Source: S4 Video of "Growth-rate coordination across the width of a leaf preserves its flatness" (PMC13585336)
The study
The authors image the same living first leaves daily from 3 to 8 days after sowing (DAS), in wild type and in the jaw-D mutant, which overexpresses miR319 and is known for wavy leaves. They segment and track the cells of the abaxial (lower) epidermis to relate cell growth and division to leaf shape.

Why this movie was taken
It displays the lineage tracking in one jaw-D leaf; S3 Video is the wild-type counterpart. A plasma membrane marker (mCitrine-RCI2A) was imaged by confocal microscopy and projected onto a curved surface mesh in MorphoGraphX. Each label colour is one clone, meaning all descendants of one cell present at 4 DAS; colours are arbitrary and may repeat. Uncoloured grey areas could not be traced between all time points. The caption covers 4 to 8 DAS with growth animated between images, so it is not continuous footage. No clock is printed, and the exact age of each frame is unsure. Black bar 200 µm (stated for S3 Video, same representation).

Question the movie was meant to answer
How much, and in what shape, do clones in different parts of a jaw-D leaf expand and divide?

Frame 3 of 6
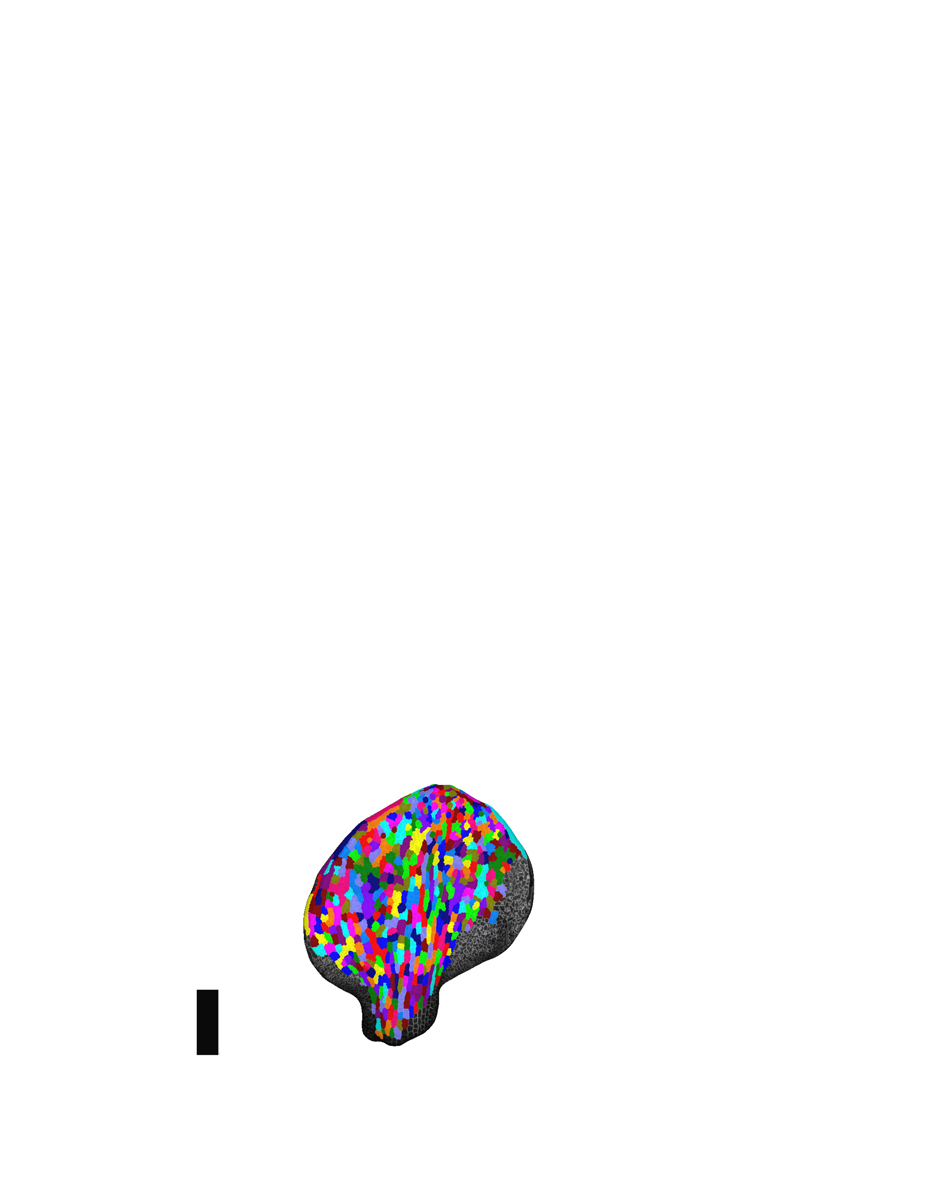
The abaxial epidermis of this jaw-D first leaf is a single sheet of cells fixed to their neighbours by shared walls, so each 4 DAS cell's descendants stay together as a patch. Patch area reflects the founder's size plus later growth, and patch shape largely records growth direction. From other work, CIN-class TCP transcription factors help leaf cells leave proliferation, typically from tip to base. In jaw-D, excess miR319 lowers several of these TCPs, prolonging growth and division [PMC10564139], particularly near the margins. The tracking asks where that extra growth goes, since a margin that outgrows the centre could buckle into waves.

The leaf, probably about 6 DAS, already has a broad blade and a short petiole, about 0.8 mm long together. Growth has been fast: projected area has risen almost ninefold since the first image and 2.8-fold in the latest step. It is also graded. In that step tip clones expand about 1.7-fold but mid- and lower-lamina clones about threefold, so tip patches are now roughly half the size of those below. Clones at the leaf base lengthen about 1.8-fold but widen only 1.3-fold, so the narrow files there reflect lengthwise growth. The long strips along the distal edge were already elongated cells in the first image and have mainly lengthened since. Small cells fill the untraced proximal flank, consistent with proliferation, but that flank's clonal growth cannot be read. The margin bulges smoothly, without obvious waves.

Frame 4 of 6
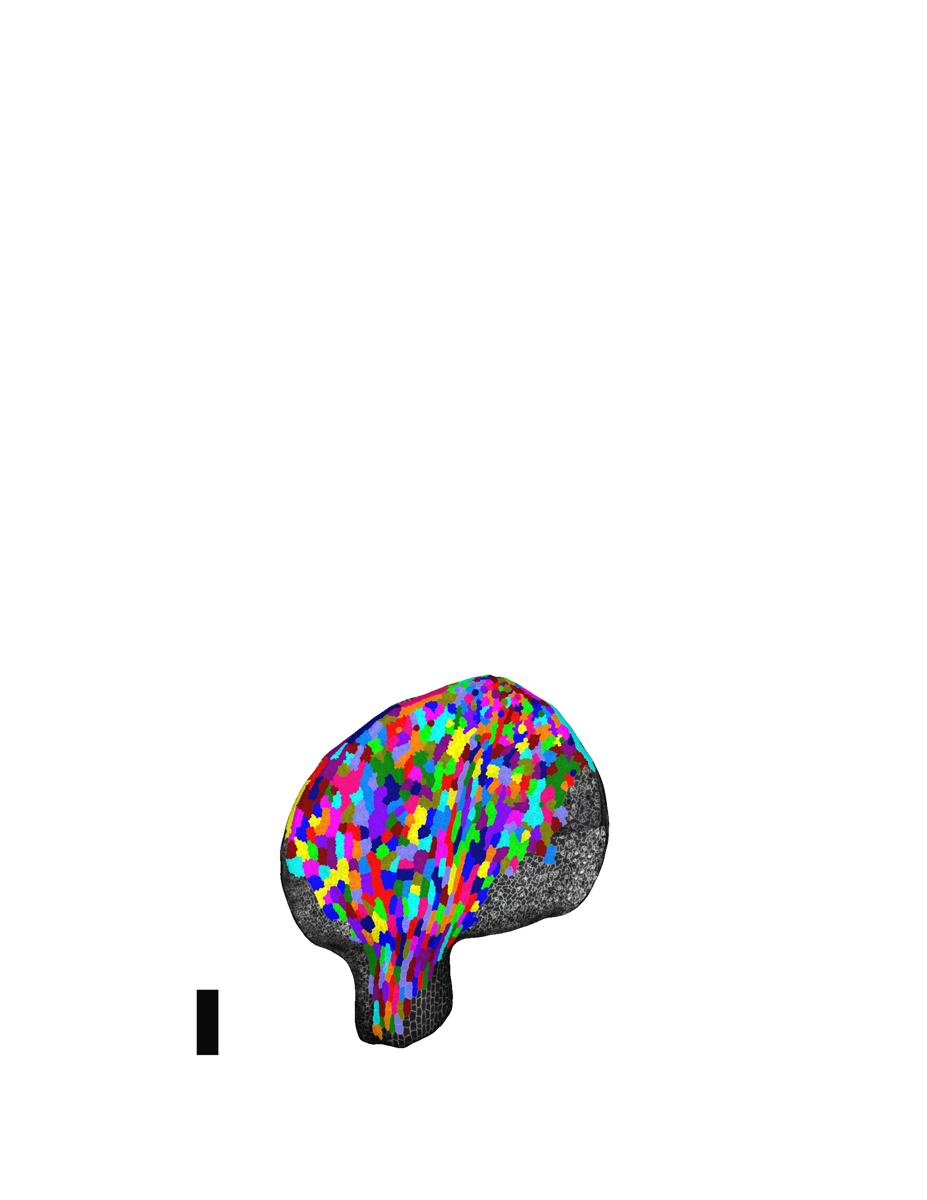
The leaf keeps expanding, most strongly below its tip. Blade plus petiole lengthens from about 0.8 to 1.1 mm, and the blade widens by a similar factor, so projected area roughly doubles, a little slower than in the step before. Mid- and lower-lamina clones expand about 2.1- to 2.3-fold into large, irregular patches, while those at the tip gain only about 1.5-fold. The difference suggests that distal cells slow first even in jaw-D, as expected if maturation still moves tip to base. Small, round tip clones, about 20 µm across, enlarge even less, about 1.4-fold, and could be early stomata.

Midrib and petiole clones stretch into longer files. At the leaf base tissue lengthens about 1.5-fold but widens only about 1.15-fold, supporting lengthwise growth there. The untraced proximal flank broadens beside the petiole and still contains many small cells, consistent with continued division, although some of its surface may have turned into view. The margin shows no clear waves. Faint walls crossing some petiole clones show that their founders have already divided, but patch area alone cannot separate division from cell enlargement.

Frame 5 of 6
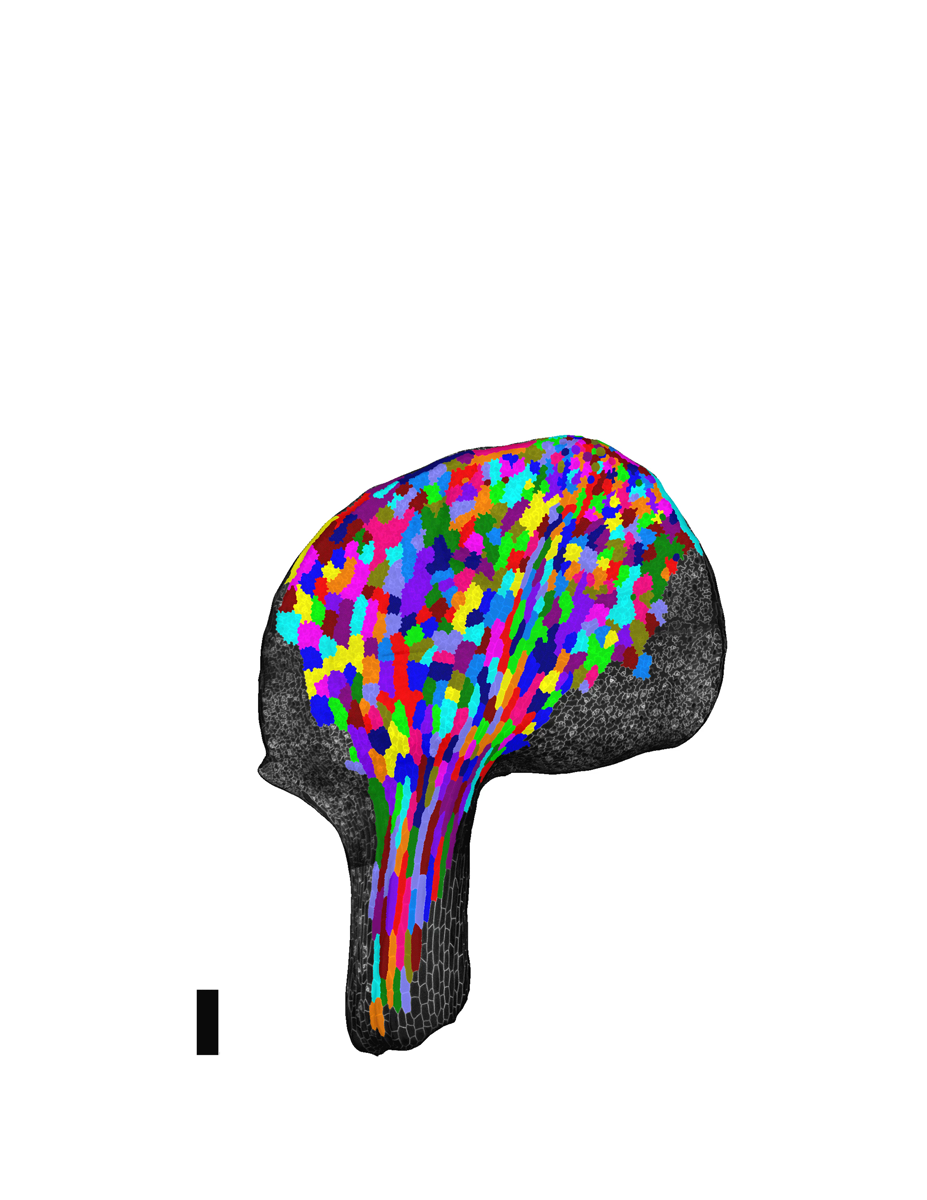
The leaf now grows differently in its parts: the petiole mainly elongates while the blade still spreads. Total length rises from about 1.1 to 1.9 mm. The petiole nearly triples in length but widens only by about a fifth to a third, and its clones draw out into strips about 2.7 times longer. Its cells, short before, are now long and brick-like, and many petiole clones still show only a few cross-walls, so cell elongation dominates; any division there has not kept cells short.

The blade gains slightly more in width than in length. Traced lamina clones expand almost equally in both directions, so much of the extra width comes from the untraced basal flanks. Tip clones grow about 1.45-fold and lower-lamina clones about 1.85-fold, so patch sizes diverge further although the growth difference is smaller than in the step before. Untraced tissue, including part of the petiole, gains about 2.7-fold against 1.9-fold for traced clones. The flanks still hold many small cells, so division probably continues there, as expected if reduced TCP activity delays maturation. The small, bright cells among them may be stomatal lineage.

A pointed projection now interrupts one basal margin. It could be an early tooth, since jaw-D leaf dissection depends largely on CUC2 in other work [PMC4844359], or an edge beginning to fold: tilted views of the matching 8 DAS mesh (S2 Video) show a domed blade with turned-down basal margins.

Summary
The abaxial epidermis grows as one sheet of cells joined by shared walls, so each clone records how its patch of leaf grew. Other work shows that CIN-TCPs push leaf cells out of proliferation and that miR319 in jaw-D lowers them [PMC10564139]. The five distinct images probably show 4, 5, 6, 7 and 8 DAS: the first and last growth stages match the 4 and 8 DAS meshes in S2 Video. By frame 3 the leaf is about 0.8 mm long, has grown almost ninefold in area since frame 1, and tip clones already lag. By frame 4 (about 1.1 mm) projected area has doubled again, with mid- and lower-lamina clones expanding over twofold and tip clones about 1.5-fold. By frame 5 (about 1.9 mm) the petiole has nearly tripled in length while blade growth slows and becomes more even. Clones stay narrow along the midrib and petiole. Small cells persist in the expanding basal flanks, suggesting that proliferation continues there, probably because TCP activity is low. The blade edge shows no clear waves in this face-on view, only one basal projection, but tilted views in S2 Video show a domed blade at 8 DAS.

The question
Largely for expansion, partly for division. Mid- and lower-lamina clones become large, broad, irregular patches; many tip clones stay small; midrib and petiole clones become long files; distal-edge clones remain thin strips, as their founders were. Each founder was one cell, so walls inside a clone show division. Counts here are limited by resolution, but the matching 8 DAS mesh in S2 Video gives roughly three cells per clone in the distal blade, five to seven in mid- and lower lamina, and four to five near the petiole junction (approximate; small cells may be missed). The basal flanks, where jaw-D overgrowth is most expected, lack clone data. Against the wild-type leaf in S3 Video, final mid-lamina clones are about one third the area and less elongated, and the whole leaf is smaller (about 1.5 versus 2.0 mm²). With one partly traced leaf per genotype, that comparison is only suggestive.

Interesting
1. A pointed projection appears on one basal margin in frame 5. The wild-type leaf lacks it, but a jaw-D leaf in S5 Video, apparently a different one, has a similar basal point. It may be an early tooth, since jaw-D dissection depends largely on CUC2 [PMC4844359], or a folding edge. I am unsure which. CUC2 and DR5 reporters and first leaves of jaw-D *cuc2* would help.

2. Long, brick-like petiole cells give way to small cells in the basal blade in frame 5. Petiole cells may switch to elongation while neighbouring blade cells still divide. The size contrast is clear; the cause is a guess, and long petiole cells in the wild-type leaf suggest it is not specific to jaw-D. Tracking both sides of the junction with a CYCB1;1 reporter and imaging BOP1/2 expression would test it.

3. Lamina clone borders are jagged by frame 5, and the S2 Video membranes show lobed pavement cells in the distal and middle blade but few lobes near the base. Differentiation therefore proceeds even in jaw-D, beside prolonged growth at the base. The lobes are clear; how far they lag wild type is not measured here. Lobe counts matched with division rates in both genotypes would decide.

